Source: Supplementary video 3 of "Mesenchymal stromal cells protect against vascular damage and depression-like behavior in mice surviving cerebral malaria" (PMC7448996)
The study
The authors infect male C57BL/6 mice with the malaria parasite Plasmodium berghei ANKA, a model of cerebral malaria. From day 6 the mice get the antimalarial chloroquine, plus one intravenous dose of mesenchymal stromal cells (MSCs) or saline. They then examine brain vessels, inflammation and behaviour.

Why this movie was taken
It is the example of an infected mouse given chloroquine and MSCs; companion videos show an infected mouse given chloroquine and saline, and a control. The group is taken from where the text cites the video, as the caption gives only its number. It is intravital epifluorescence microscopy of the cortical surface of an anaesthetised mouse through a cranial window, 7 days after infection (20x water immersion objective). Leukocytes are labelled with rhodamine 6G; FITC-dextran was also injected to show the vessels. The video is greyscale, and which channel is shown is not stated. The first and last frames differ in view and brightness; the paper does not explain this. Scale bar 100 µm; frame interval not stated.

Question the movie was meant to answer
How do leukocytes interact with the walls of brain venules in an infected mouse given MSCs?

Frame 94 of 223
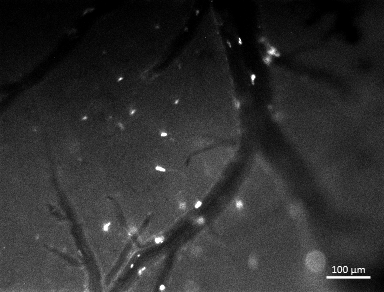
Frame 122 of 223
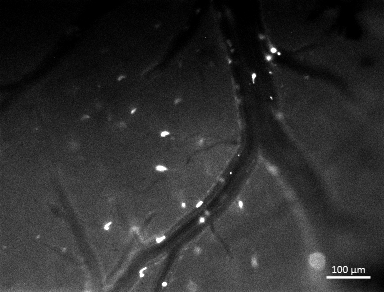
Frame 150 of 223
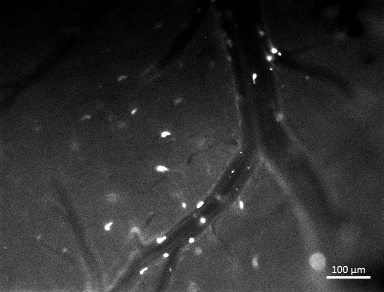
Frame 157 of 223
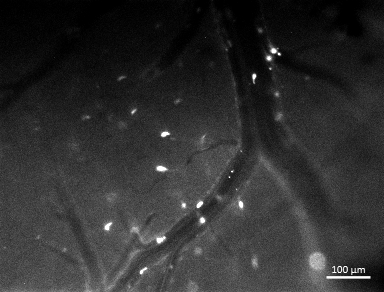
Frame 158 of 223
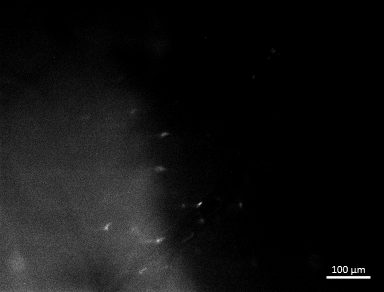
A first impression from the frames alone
A class of tiny bright particles builds up late in one venule segment. This segment shows almost no tiny sharp spots in sampled close-ups 1-96. One is present by frame 108, two or three by 121-127 and about four or five by 146-157, several almost motionless. The large adherent cells do not increase in parallel, so a separate, smaller class of particle is accumulating. The notes suggested platelets but did not point out the one-way build-up. Established: rhodamine 6G stains platelets; lipophilic cationic dyes also enter malaria-parasite mitochondria, and reticulocytes keep mitochondria. The spots could therefore be platelets, parasitised red cells, reticulocytes or cell fragments. Parasitised cells holding to a venule wall one day after chloroquine would matter most for this disease. Prolonged excitation of rhodamine 6G might also injure endothelium and attract platelets, making the build-up partly caused by imaging.

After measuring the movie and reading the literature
Tiny particles stick inside one brain venule
Late in one recording from a treated malaria mouse, six bright particles much smaller than white blood cells stopped in one brain venule and four were still there at the end; they may be platelets, but the movie cannot show what they are or why they stopped.

Six tiny bright particles stop in one venule segment after frame 107, and four of the six are still there at frame 157. That much is seen. What they are and why they stop is untested: the movie has one channel, no platelet, leukocyte or parasite marker, no light control and no frame interval.

The segment lies between two adherent leukocytes and the bend. Up to frame 100 it holds almost no stationary small spots, apart from faint objects beside rolling leukocytes at about frames 41-70; from about frame 130 it holds roughly three. Four of the six particles can be seen moving before they stop; two simply appear. The longest-lasting stays 50 frames and creeps about 14 um. Two leave again, so this is a net gain, not the one-way build-up first described. Their width, 3.3-4.4 um at the pixel limit, is under half that of larger cells in the field.

Controls are good but incomplete. Bright synthetic spots are recovered 30 of 30 times in early frames, dim ones 18-25 of 30. Focus in frames 1-70 is comparable with late frames, but frames 71-105 are slightly defocused. Trunk and lower branches show no net rise of stationary spots, though passing small objects in the trunk do become more frequent. Long streaks at frames 153-154 show that flow continues, but some local slowing cannot be excluded.

In the infected saline movie, one small branch gathers spots late, but its flow nearly stops, so it is only a partial repeat. The uninfected movie has fixed fine spots from its first frame and no build-up. Fixed small spots alone are therefore not a sign of disease.

Platelets fit best, at about 60%. CD41-labelled platelets are known to stick in brain venules of mice with this infection; the nearest paper is PMC3486917, with PMC3118350 and PMC4256476. Infected red cells are less likely, as PMC3486917 found they do not arrest. Fragments remain possible. Light injury may contribute, since FITC-dextran is listed as phototoxic.

The source paper counts only leukocytes. The Fig. 3 still from this movie shows one or two of the spots without remark. What is left as new is narrow: a known kind of event, seen in one vessel of one chloroquine- and MSC-treated mouse. The deciding test is CD41, CD45 and parasite labels together, with continuous against brief illumination.

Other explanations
Identity rivals:
1. Cell fragments or microparticles (about 15%). For: at frames 101-104 the first object passes between two adherent leukocytes and bright matter stays at the left one. Against: it is already visible upstream at 98-100.
2. Parasitised red cells or reticulocytes with stained mitochondria (about 10%). For: a stained organelle would look this small. Against: PMC3486917 reports that infected cells slow in capillaries but do not arrest and do not bind venule walls in this model.
3. Small or out-of-plane leukocytes (about 5%). Against: under half the width of the larger cells, and sharp.
Remaining about 10%: focus, flow or something not considered.
Cause rivals (may overlap the identity reading):
4. Light-and-dye injury attracting platelets (about 30% as a contributor). For: late onset under illumination; PMC7858264 lists high-molecular-weight FITC-dextran as phototoxic and thrombus-inducing, and FITC-dextran was injected here. Against: neighbouring vessels in the same light and the control movie show no build-up; FITC excitation is not the rhodamine band.
5. Local slowing of flow (about 10% in this movie). For: lumen frame-to-frame correlation rises 0.51 to 0.93, though the stuck spots themselves raise it; one creeping leukocyte slows almost to a halt by about frame 150. Against: long streaks (18 and 26 px) cross at frames 153-154; F and another leukocyte still move on late.
6. Focus change (about 5% for A, C, D). Against: movement before stopping is seen; focus at frames 1-70 is comparable. For: frames 71-105 are slightly defocused, just before onset.

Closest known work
Nearest: PMC3486917 (opened, passages). Individual CD41-labelled platelets or small aggregates adhere to venule endothelium in P. berghei ANKA mice with flow preserved, not in uninfected or hyperparasitaemic mice. Same: small arrested objects in venules. Differs: identity proven there, CBA mice, no chloroquine or MSC.
PMC3118350 (opened, passages): adherent CD41+ platelets and leukocytes raised in pial venules of infected C57BL/6 mice on day 6. Same strain and vessel type; differs in label, treatment and in counting adherent cells rather than arrivals.
PMC4256476 (opened, passages): clusters and strings of arrested platelets on P-selectin patches.
PMC7858264 (opened, passages): FITC-dextran as phototoxic thrombus inducer.
PMC4561902 (opened): searched for rhodamine, no match.
Search results only: PMC1550823, PMC4102563, PMC9614070.
Left as new: only that such particles are seen stopping one day after chloroquine + MSC, in one vessel of one mouse; my search found no paper measuring this.

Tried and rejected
Focus artefact: unlikely for A, C and D (movement seen), not excluded for B and E, which appear in place. Low sensitivity early: rejected for spots of amplitude 110 or more, not for dim ones (18-25 of 30 found). Hot pixels: rejected, the spots start and creep. Lumen correlation as flow gauge: ambiguous, raised by the spots themselves. Streak counts per 20 frames 3, 2, 0, 0, 1, 1, 4, 6: several late ones are the creeping leukocyte or spots C and F, so they are not a clean flow measure. Lumen width: 43-44 um early and late, 55-56 um at a second section; one bin of 34 um (frames 111-130) is unexplained. Right branch: out of focus. Saline tissue spots fall from 2.7 to 0 with focus drift, so late counts in that movie are not focus-matched. Rate per minute: no frame interval.

